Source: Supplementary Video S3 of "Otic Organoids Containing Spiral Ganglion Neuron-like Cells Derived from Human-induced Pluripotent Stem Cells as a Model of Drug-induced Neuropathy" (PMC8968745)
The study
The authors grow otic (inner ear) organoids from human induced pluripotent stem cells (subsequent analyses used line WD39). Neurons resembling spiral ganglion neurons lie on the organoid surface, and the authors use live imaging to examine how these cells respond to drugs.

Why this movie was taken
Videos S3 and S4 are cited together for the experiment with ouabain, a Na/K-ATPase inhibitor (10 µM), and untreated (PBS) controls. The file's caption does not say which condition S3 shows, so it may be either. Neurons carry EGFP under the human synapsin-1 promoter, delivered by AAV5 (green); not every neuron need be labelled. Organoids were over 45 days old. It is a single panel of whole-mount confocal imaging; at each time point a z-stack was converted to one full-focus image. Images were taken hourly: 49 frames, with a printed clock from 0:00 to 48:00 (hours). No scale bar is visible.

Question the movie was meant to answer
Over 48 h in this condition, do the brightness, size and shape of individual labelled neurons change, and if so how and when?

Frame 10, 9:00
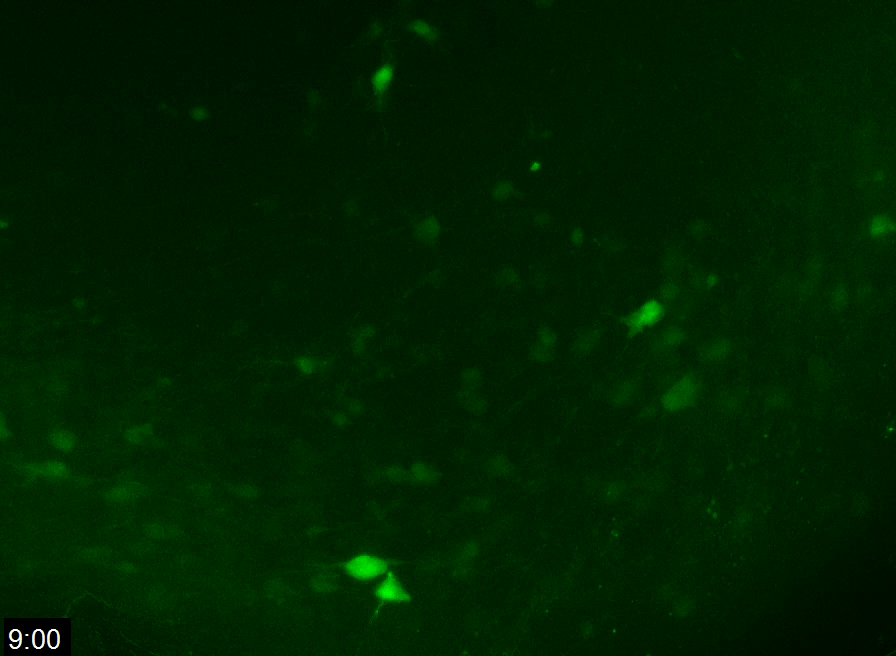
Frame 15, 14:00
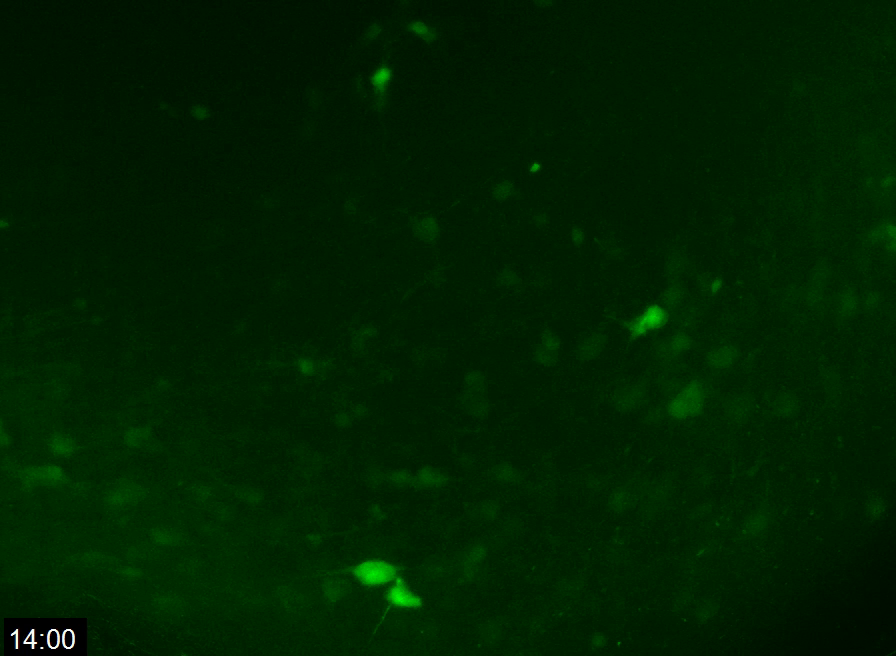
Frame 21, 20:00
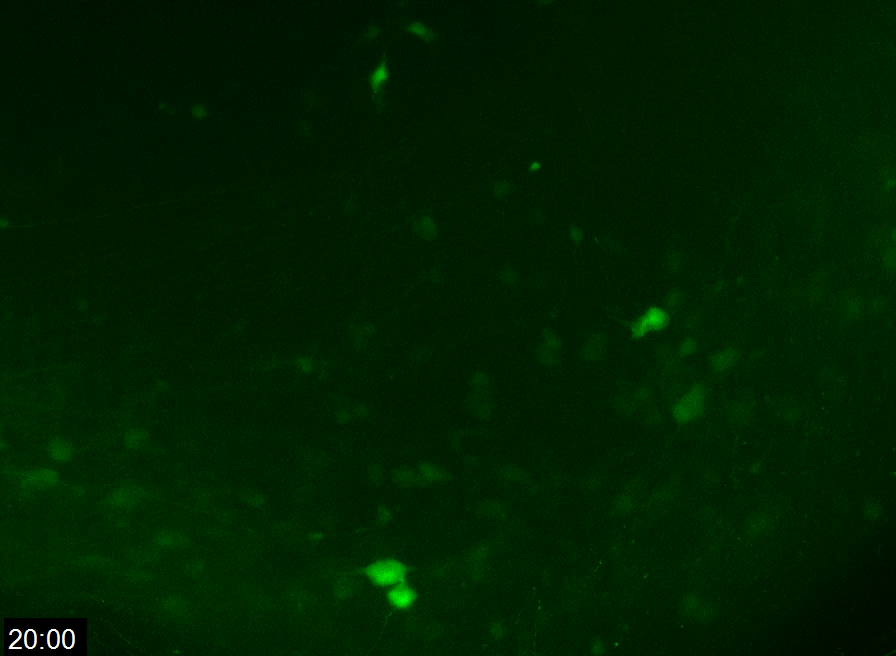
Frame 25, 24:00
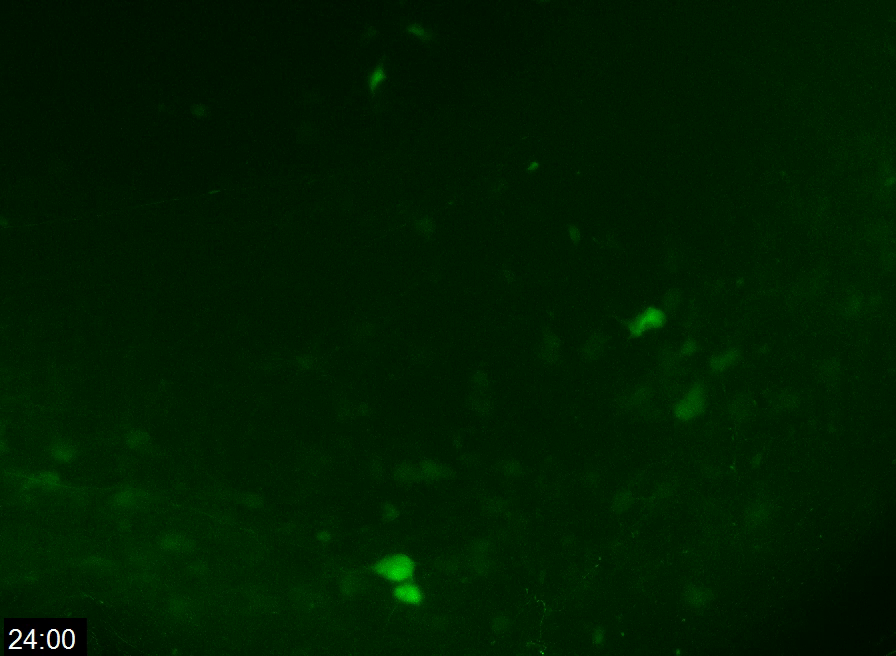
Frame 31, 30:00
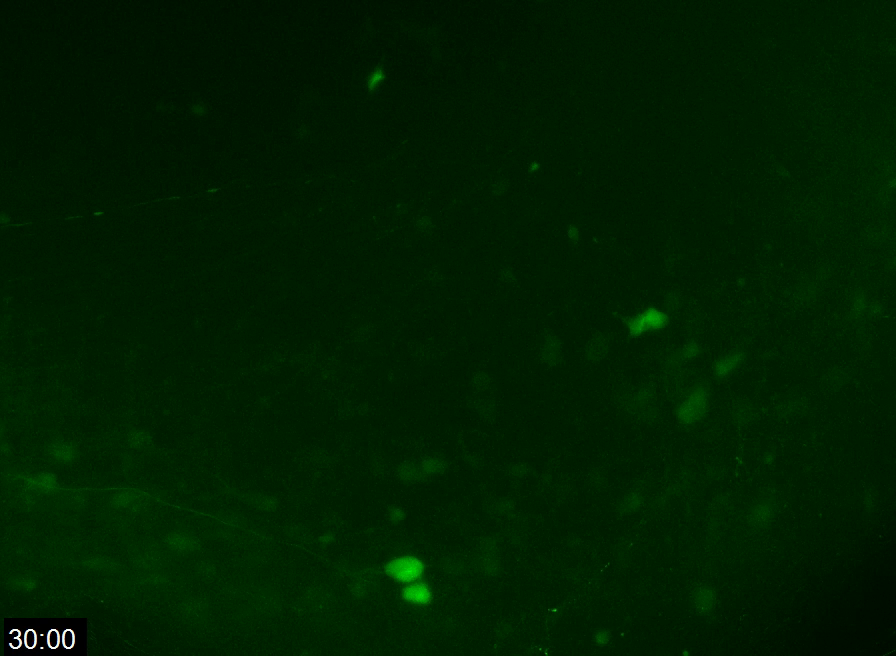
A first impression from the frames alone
The lower neuron rounds up and swings back to its partner as its early neurite bends and fades, then re-elongates: possible release of a tensed process. Seen: up to about 17:00 the soma lies displaced sideways from its partner, stretched and lobed, with a straight thin neurite. By 19:00-20:00 the far lobe is drawn in, the soma is nearly round and sits back under the upper cell, and the neurite is fainter and slightly bent. By 24:00 it has elongated again without regaining its earlier outline. Established: neurites can carry tension, and losing an anchor can let actomyosin recoil a soma. Inference: a tethered neurite held the cell out against adhesion to its partner, and slackening or detachment let it spring back. This links rounding, return and neurite loss as one mechanical event instead of injury. Toxic rounding or local tissue shift could look similar.

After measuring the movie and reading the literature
Untreated neuron retracts a lobe and briefly rounds
In one neuron of an untreated inner-ear organoid, a side lobe was drawn in over two to three hours and the cell became round and then elongated again, while its thin process stayed visible for hours more, which argues against the snap-back of that process as the cause.

What cannot be tested comes first. There is no cytoskeletal marker, no cut and no z-stack, so the cause of this event is inferred, and it is one event in one cell.

The movie is the untreated control: its bright pair is Fig. S8A 'Control, Cell 1, 2', and Fig. 6C matches S4.

The shape change is real. The lower neuron is stretched sideways at 16 h and nearly round at 19 h (aspect ratio 1.85 to 1.04), then 1.42 by 23 h. At 18 h the lobe is only a thin spike. Projected area falls 14% with equal total signal at frames 17 and 20, so the lobe was drawn in; signal falls somewhat later. It is not saturation or a bad frame.

The 'swing back' is mostly not a movement of the cell body. Half of the 11.3 px change in offset is the upper cell moving right. In the lower cell the right edge retreats 11 px, the left edge 2-3 px and the inscribed circle 1 px. Relative to tissue the body does slip about 3 px left.

The tethered-neurite explanation is not supported. The visible neurite points down and left, so it could not hold the soma out to the right. It dims mainly before the event and remains traceable until about frame 27, seven to eight hours after rounding. It is nearly straight while the cell is round, and was as bowed at frames 2-9. Some measurements lean the other way: a 1.7 px bow at frame 18, a 30% dip in contrast, a steeper slope, and a brief 1.9 px closing toward the partner. The far anchor is not visible, so I leave this idea at 7%.

I counted how often somata round and re-elongate. In the S5 control it is 5 of 17 tracks, but only 1 is as fast, and it shortens without a lobe. In S4 it is 1 of 19, none fast; in S6, with dying cells, 4 of 9. Among 13 other S3 tracks the single hit is a fibre crossing. So slow reshaping is common in one control, whereas the fast lobe retraction is a single case. This lowers my reading of intrinsic reshaping to about 65%; adhesion loss at the lobe tip (15%) and tilt in z (10%) remain.

The paper shows the cell in Fig. S8A but the text read does not describe the event; Fig. S7 is too coarse. Spiral ganglion neurons are known to retract processes (PMC4566076). What is left is one undescribed example of a known kind.

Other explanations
1) Release of the visible tensed neurite (reader's idea), about 7%. For: 1.7 px bow at frame 18, 30% contrast dip, steeper slope, and a transient 1.9 px closing toward the upper cell. Against: the neurite leaves down-left, so it could not hold the soma out to the right, and its release predicts up-right motion, whereas the soma went left; it is traceable and nearly straight during rounding and until about frame 27, 7-8 h later; it was equally bowed at frames 2-9 while the soma was held out. Its far anchor is outside or too faint to see, so slackening there is not fully tested.
2) Loss of adhesion at the tip of the right lobe with passive recoil, about 15%. For: tapering spike at frame 19, small soma slip away from the lobe. Against: takes 2-3 h and no distal process is seen. Not separable from active retraction at one frame per hour.
3) Tilt of the soma in z, about 10%. For: projected area falls with signal kept. Against: the lobe narrows to a spike while the body stays in place. Z-stacks are not available.
4) Drug injury: not applicable, PBS control, and the cell persists to 48 h; phototoxic stress is about 2% and untested.
5) Tissue drift alone, about 1%: explains part of the upper cell's motion, not the rounding of one cell.

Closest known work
Nearest opened paper: PMC4566076 (passages read): mouse spiral ganglion neurons in cochlear explants extend and retract processes (10-60% of fibres starting in the outer-hair-cell region retract). Same neuron family and retraction; differs in being distal fibres of embryonic mouse, not a soma lobe in a human organoid. PMC7642122 (passages read): interneurons extend and retract leading-process branches; same kind, different neuron, faster. PMC11790904 (passages read): process extension, membrane tension and actomyosin drive somal translocation; forward movement, not recoil. PMC8968745 (opened): same cells in Fig. S8A, event not described. PMC13538037 (abstract only): a lead. What is left as new is only a single, undescribed example in this cell type; searches gave no direct match for soma recoil after neurite detachment.

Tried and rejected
Saturation, bleaching and spliced frames. Tissue drift: smooth, no local jump. Thresholds 0.3-0.7. First neurite tracer jumped to the soma edge at frames 8-11, replaced by a line-fit tracer tested with injected bows. First soma tracker broke at the frame 24/25 field shift; rerun with shift correction in S3-S6. That tracker merges the touching pair and so misses the index cell; the same aspect-ratio thresholds applied to the split segmentation do find it (1.65, 1.08, 1.70). One flagged S3 track rejected as fibre overlap; the fast S5 track is real shortening but without a lobe; the other hits in a check were not all checked by eye.

